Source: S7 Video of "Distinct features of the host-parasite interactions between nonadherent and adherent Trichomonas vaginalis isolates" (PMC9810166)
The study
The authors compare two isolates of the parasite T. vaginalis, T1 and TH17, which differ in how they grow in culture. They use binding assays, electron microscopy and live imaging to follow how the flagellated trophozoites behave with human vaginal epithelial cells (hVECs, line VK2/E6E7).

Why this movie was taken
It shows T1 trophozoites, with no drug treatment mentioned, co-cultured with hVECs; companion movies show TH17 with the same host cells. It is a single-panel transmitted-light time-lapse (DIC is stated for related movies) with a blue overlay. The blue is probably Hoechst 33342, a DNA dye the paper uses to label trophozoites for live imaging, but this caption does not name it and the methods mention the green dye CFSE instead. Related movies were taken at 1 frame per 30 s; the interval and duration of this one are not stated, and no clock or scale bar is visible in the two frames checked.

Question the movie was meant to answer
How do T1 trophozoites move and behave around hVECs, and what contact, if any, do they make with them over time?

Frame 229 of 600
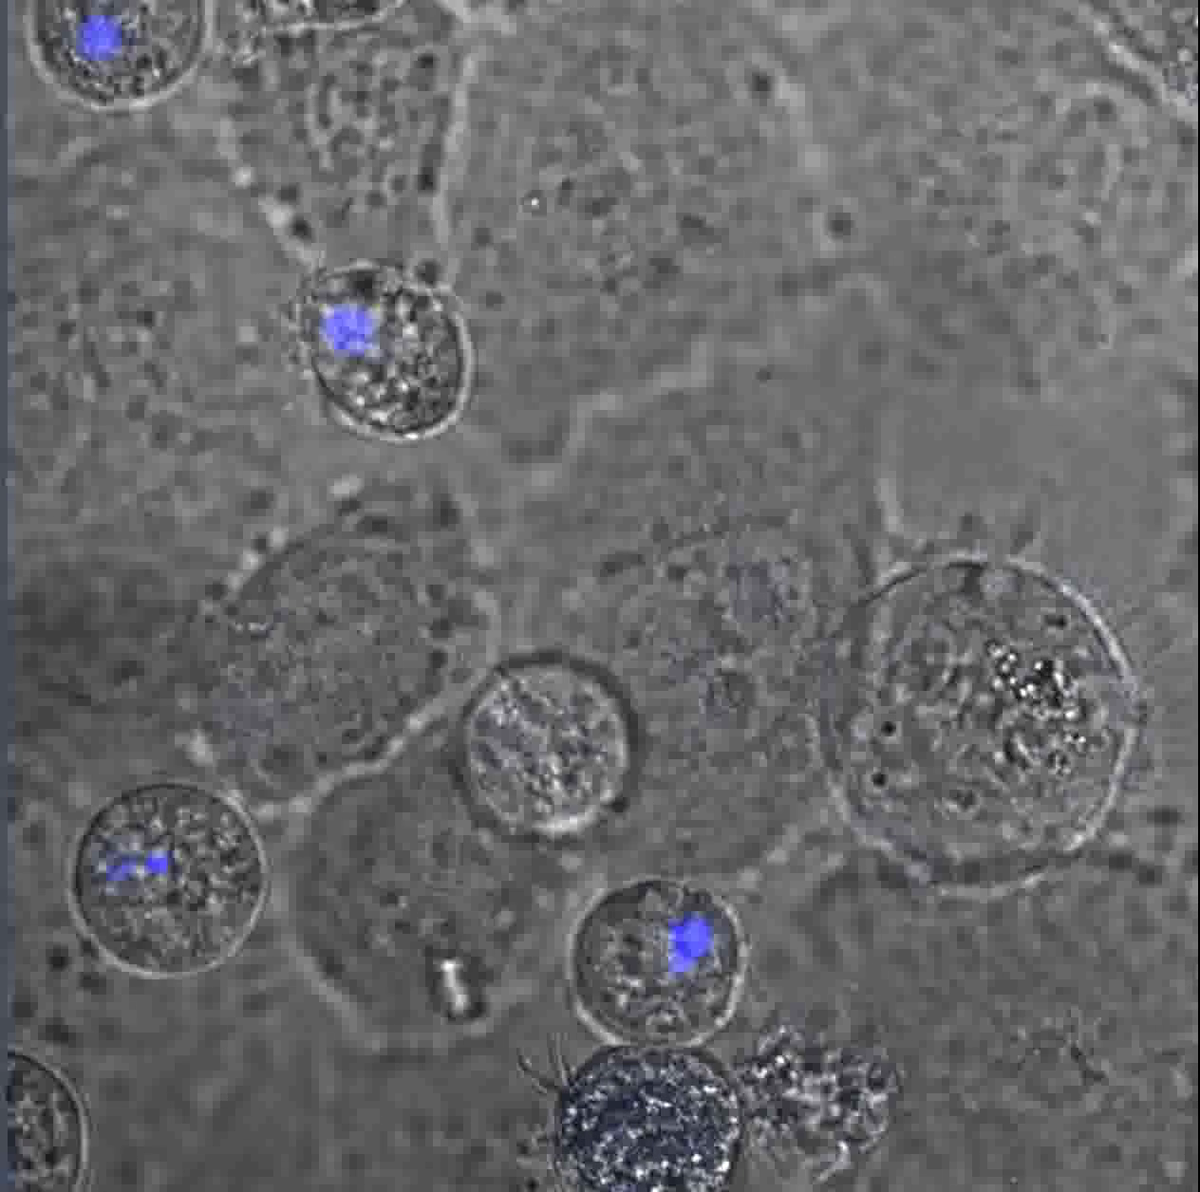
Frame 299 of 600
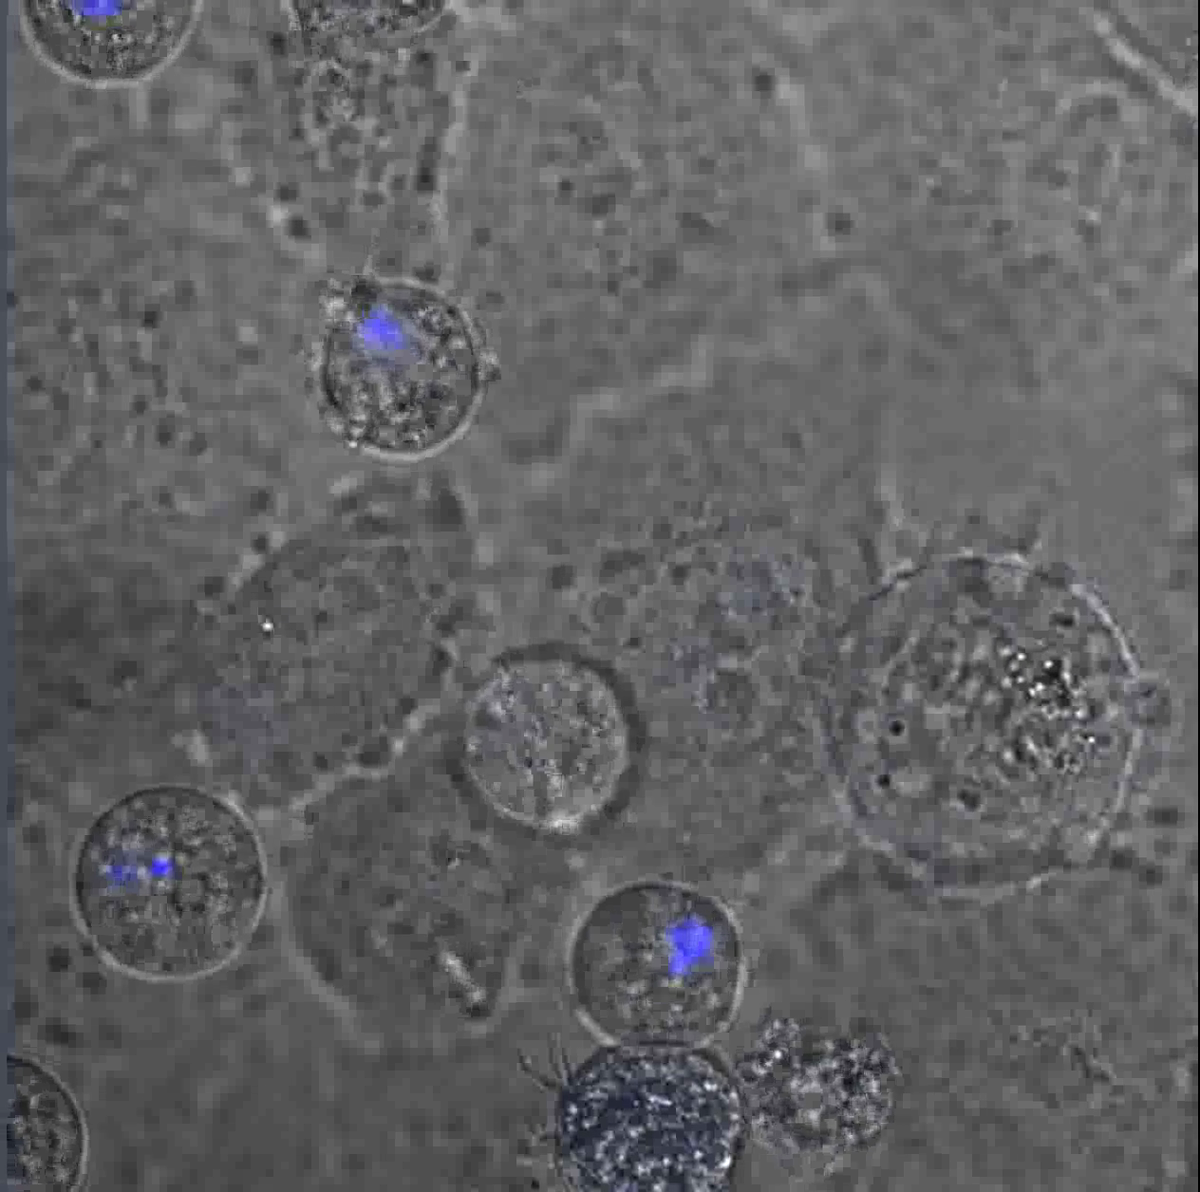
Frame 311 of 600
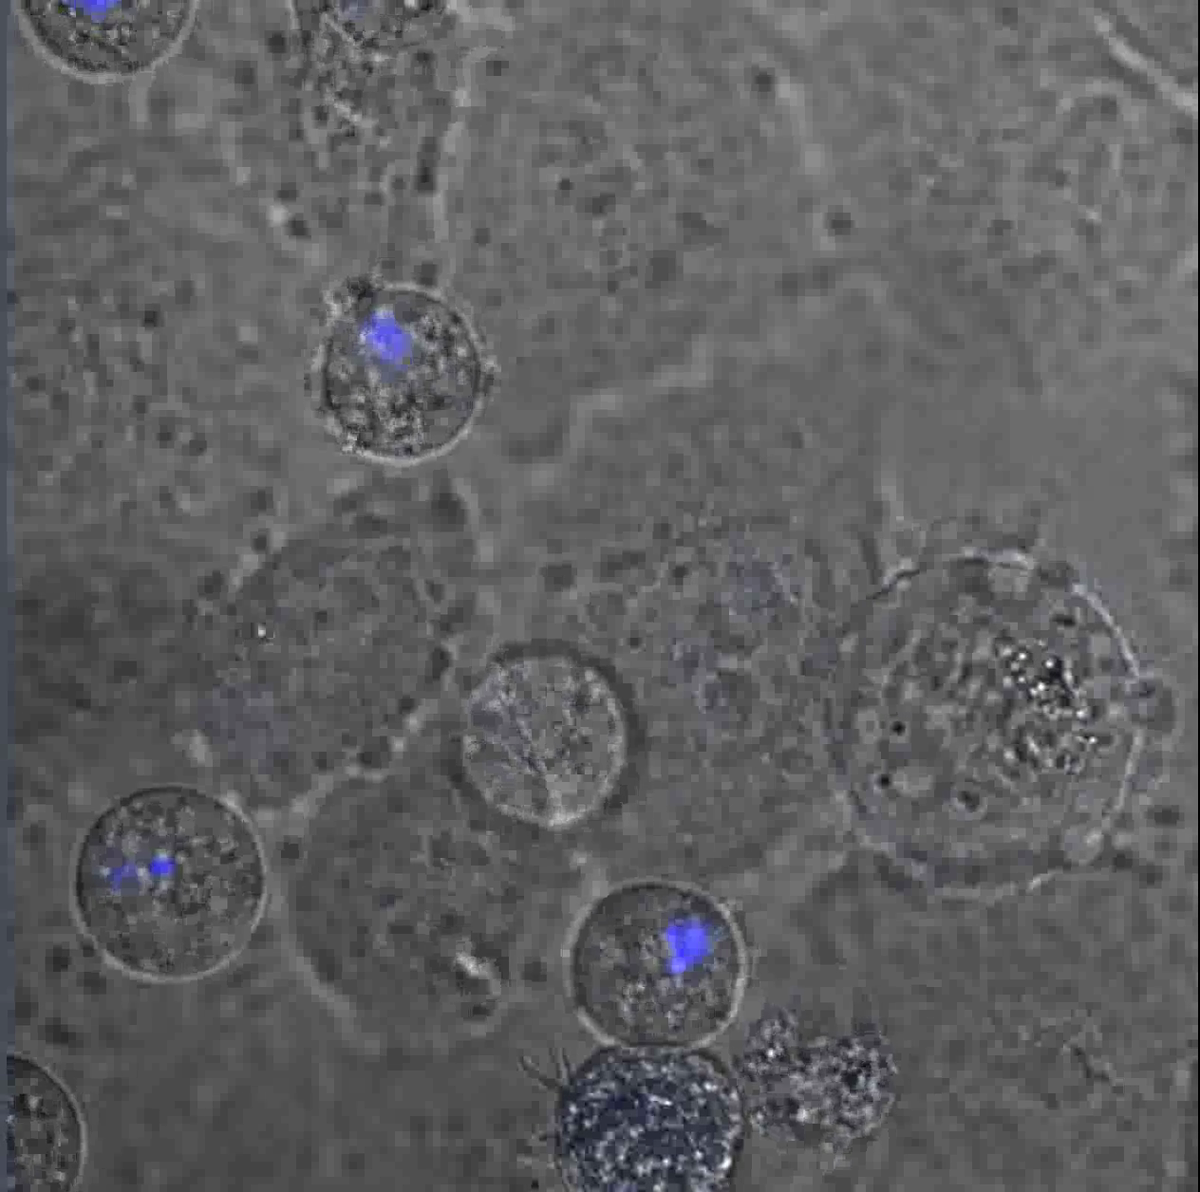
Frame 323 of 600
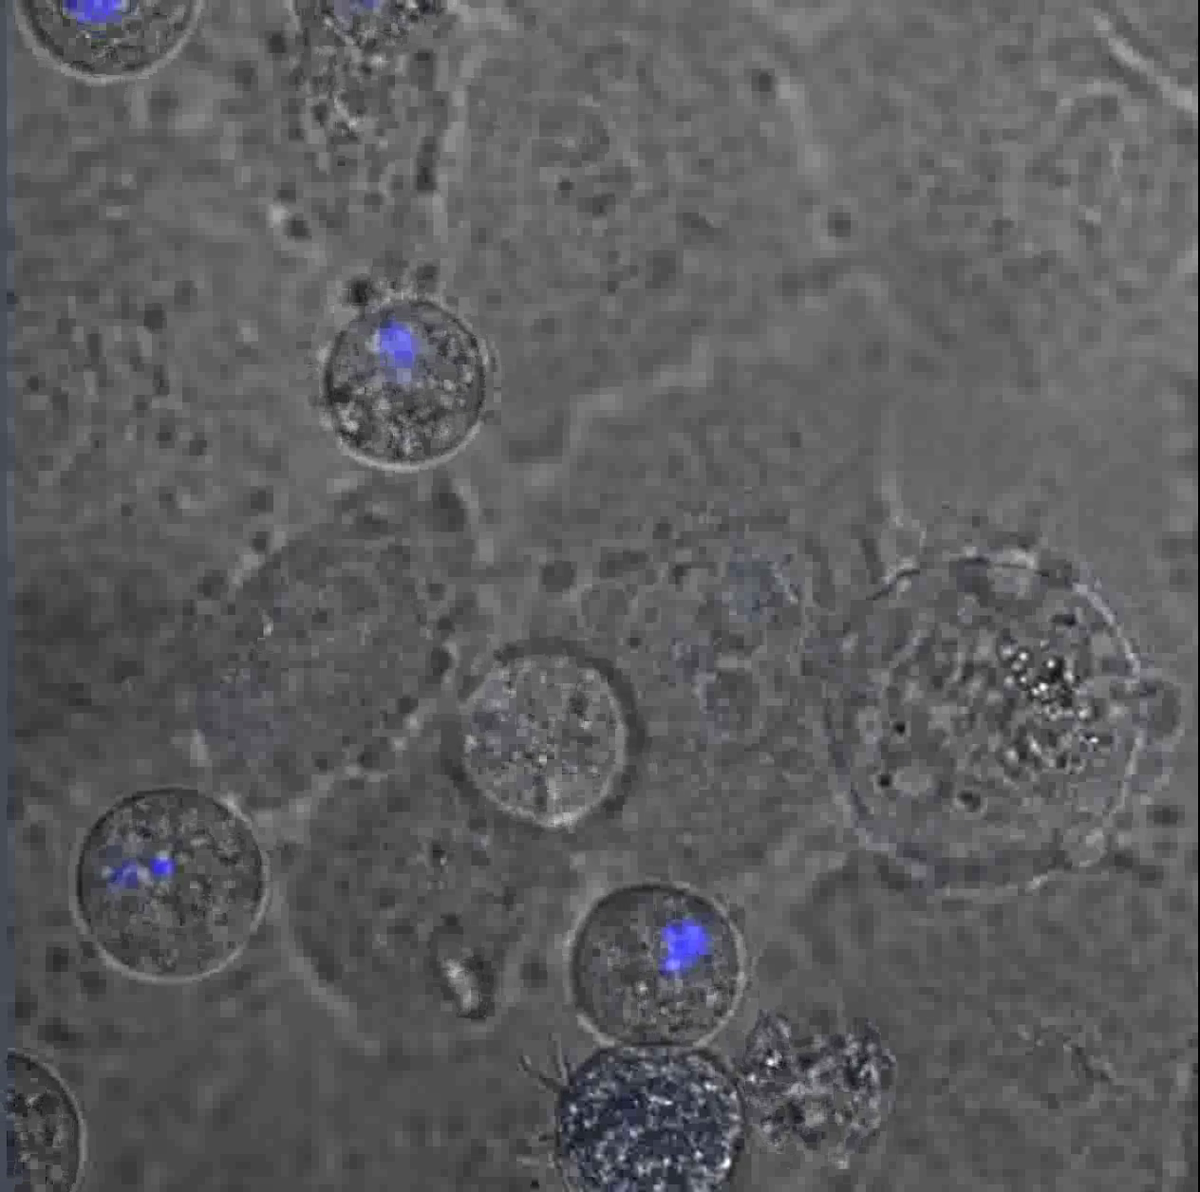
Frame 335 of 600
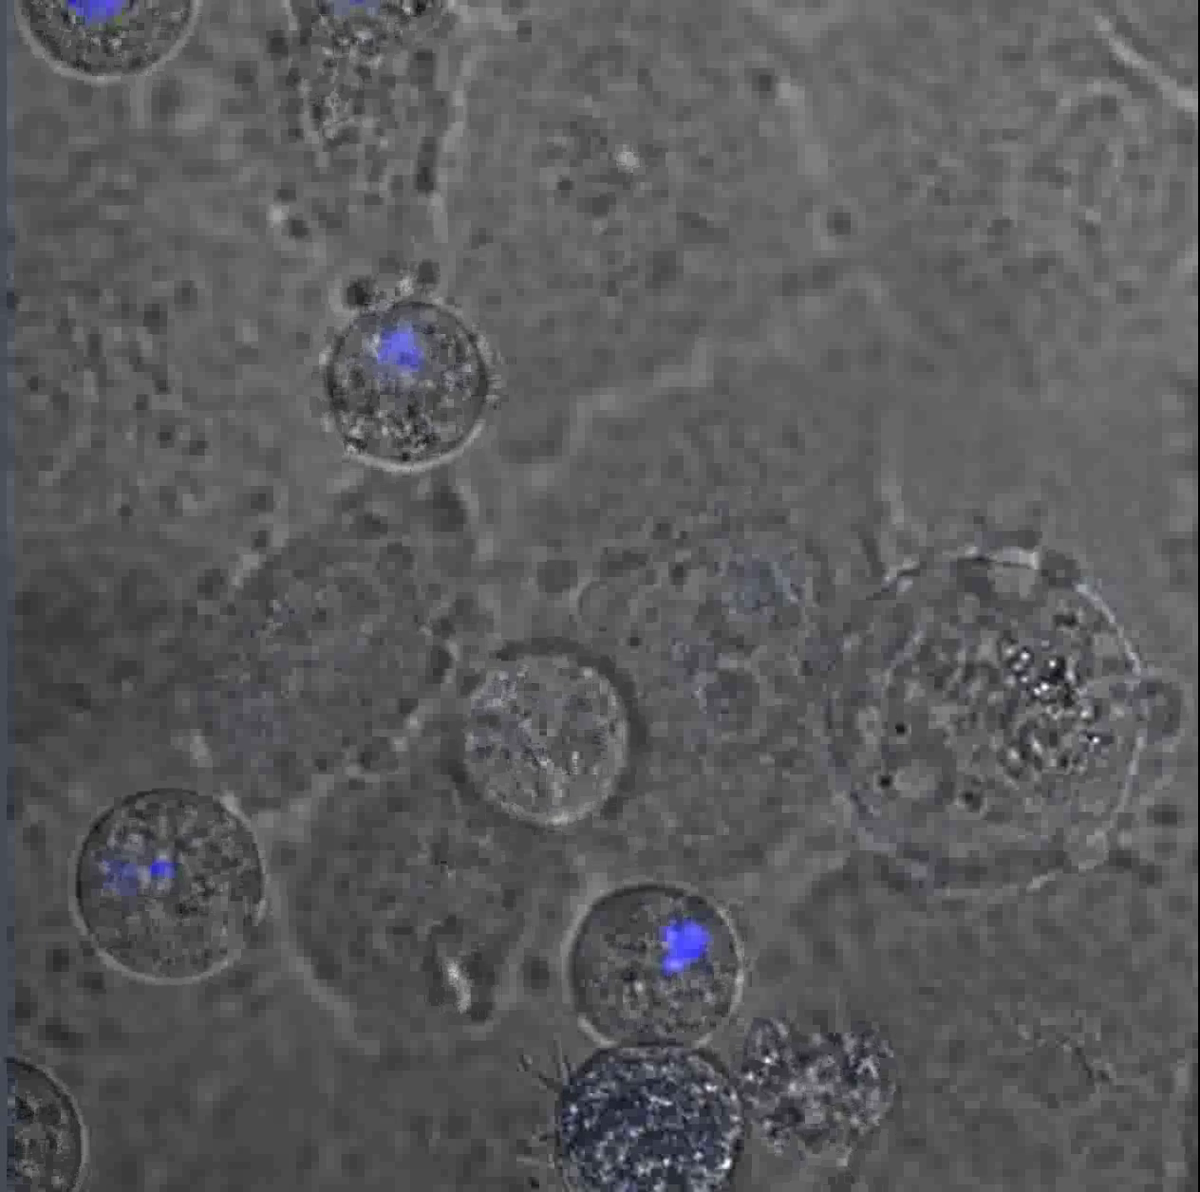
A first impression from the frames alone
Low domes on host cells swell into large clear blebs with no spread parasite on the site. Seen: a small clear dome on the outer margin of the fringed cell is visible by about frame 253. It is followed by more domes, then large clear spheres at the upper margin by 445-461, one at the lower side, and rounded outlines around the neighbouring host cell. Most of the fine fringe is lost as they grow. The blebs persist instead of retracting, unlike the short-lived protrusion of the central round cell at about 153. Established: non-retracting blebs usually mean membrane has separated from a cortex that can no longer contract, as in oncotic or late injury, and T. vaginalis secretes proteases and pore-forming proteins. Inference: injury here may be contact-independent, which would matter for an isolate thought to adhere poorly. Phototoxicity is an equal rival.

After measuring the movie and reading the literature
Host cells bleb, and some parasites fail too
Vaginal cells filmed with a poorly sticking parasite slowly grow large clear bubbles that do not shrink back, but two of four labelled parasites also bubble or break up in the same film and there is no parasite-free control, so the cause cannot be told.

The test that would decide this, host cells alone at the same light dose, is absent from the paper's movies, so the cause stays untested.

The blebs are real. In one T1 co-culture, the large fringed epithelial cell and its neighbour grow low clear domes that swell into large pale spheres and stay. For the one bleb that could be tracked, the edge advances 0.39 px per frame between frames 300 and 560 and never falls back by more than 4 px. Established cell biology reads non-retracting growth as membrane lifted from a cortex that no longer contracts, as in oncosis.

Three details need changing. A bulge on the right margin is present by frames 72-120, well before 253. The fringe disappears from view by frames 24-60, when the movie leaves its sharp first keyframe group, so it cannot be tied to bleb growth. And a third host cell, upper left, is also affected.

The parasites matter. Of four labelled trophozoites, two bleb or break up late in the film, one clears and fades, and one stays intact. Faint blue spreads through the three blebbing host cells but not through three other host areas or cell-free ground. Dye entering leaky cells, or autofluorescence, could do this; the source was not tested.

Failure of some parasites favours deterioration of the preparation, from light or medium, at about 45%. Against it stand the intact parasite, the unaffected host areas, and the order of events: host bulges come before parasite failure. Those facts fit contact injury, cells already dying at frame 1, or a soluble parasite product about as well. One focal plane cannot exclude a thin parasite or earlier contact. In S3, host cells with close TH17 parasites also bleb, so the sign is not special to T1. S4, S6 and S8 cannot serve as controls.

The paper uses S7 to say T1 rolls and floats with less anchoring. The passages and Figs 1, 2, 4, 5, 6, 7 and S1 that I opened do not report host blebs. Its LDH assay with TH17 shows little release by 60 min; T1 was not plotted. The nearest paper opened, PMC4406492, filmed necrosis-like death of cervical cells with contact, and saw no damage from parasite-cultured medium. Contact-independent cytotoxicity was claimed in 1993, in a paper I could not open.

What remains is persistent blebs on three host cells beside T1: an ordinary sign of injury, cause unknown, and mainly a caution about the late part of this movie.

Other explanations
1. Contact injury, before or during the film: about 20%. For: rounded cells including an unlabelled central round cell lie against or near host cells, contact before frame 1 or out of plane is unseen, damage clusters around them, and S3 has blebs with close contact. Against: no adhesion on the outer right margin is seen; T1 binds only a few cells per 1,000 hVECs (Fig 2B).
2. T1-derived soluble injury without contact: about 15%. For: no spread parasite on site; patchy host damage and host-first order are compatible. Against: some parasites fail too; PMC4406492 saw no damage from parasite-cultured medium in Z172 cells. Distance dependence was not tested, as out-of-field parasites are unknown.
3. Cells already dying or detaching at frame 1: about 18%. For: fringed cell rounded and granular debris present at frame 1; patchiness. Against: flat neighbours fail progressively.
4. Focus or compression artefact: about 2% for the blebs; likely for much of the fringe loss.

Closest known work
Nearest opened: PMC4406492 (passages): DIC time-lapse of T. vaginalis with cervical Z172 cells, 70% disrupted, 18% necrosis-like, 8% apoptosis-like at 10 h. Same: filmed necrosis-like host injury. Differs: contact present; parasite-cultured medium and inactive parasites caused no damage; the passages read do not describe persistent clear blebs or a nonadherent isolate. What is left as new is only these blebs with isolate T1, cause unknown.
PMC1195007 (Pindak 1993, 'Contact-independent cytotoxicity of Trichomonas vaginalis'): tried, unavailable; title from the reference list; the same idea as the inference. PMC3648012 (Lustig 2013, contact-dependent cytolysis): tried, unavailable.
PMC3513597 (not opened, abstract): oncosis, Na+ influx, swelling and blebbing; same morphology class, no parasite. PMC11468280 and PMC8718804 (not opened, abstracts): Hoechst and blue-light phototoxicity as a live-imaging concern.

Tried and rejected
Hough fit of bleb radii: stable on the left parasite (94-96 px) but inconsistent on blebs, not used. Top, right and neighbour kymographs too faint or mixed with cell expansion; only the lower-right edge used. Splicing or frame repeats: the 12-frame jumps also occur in empty background, as expected of keyframes. Whole-frame bluing: rejected, cell-free area stays at zero. All parasites failing: rejected, one stays intact. Conversion to minutes or microns: no clock or scale bar.

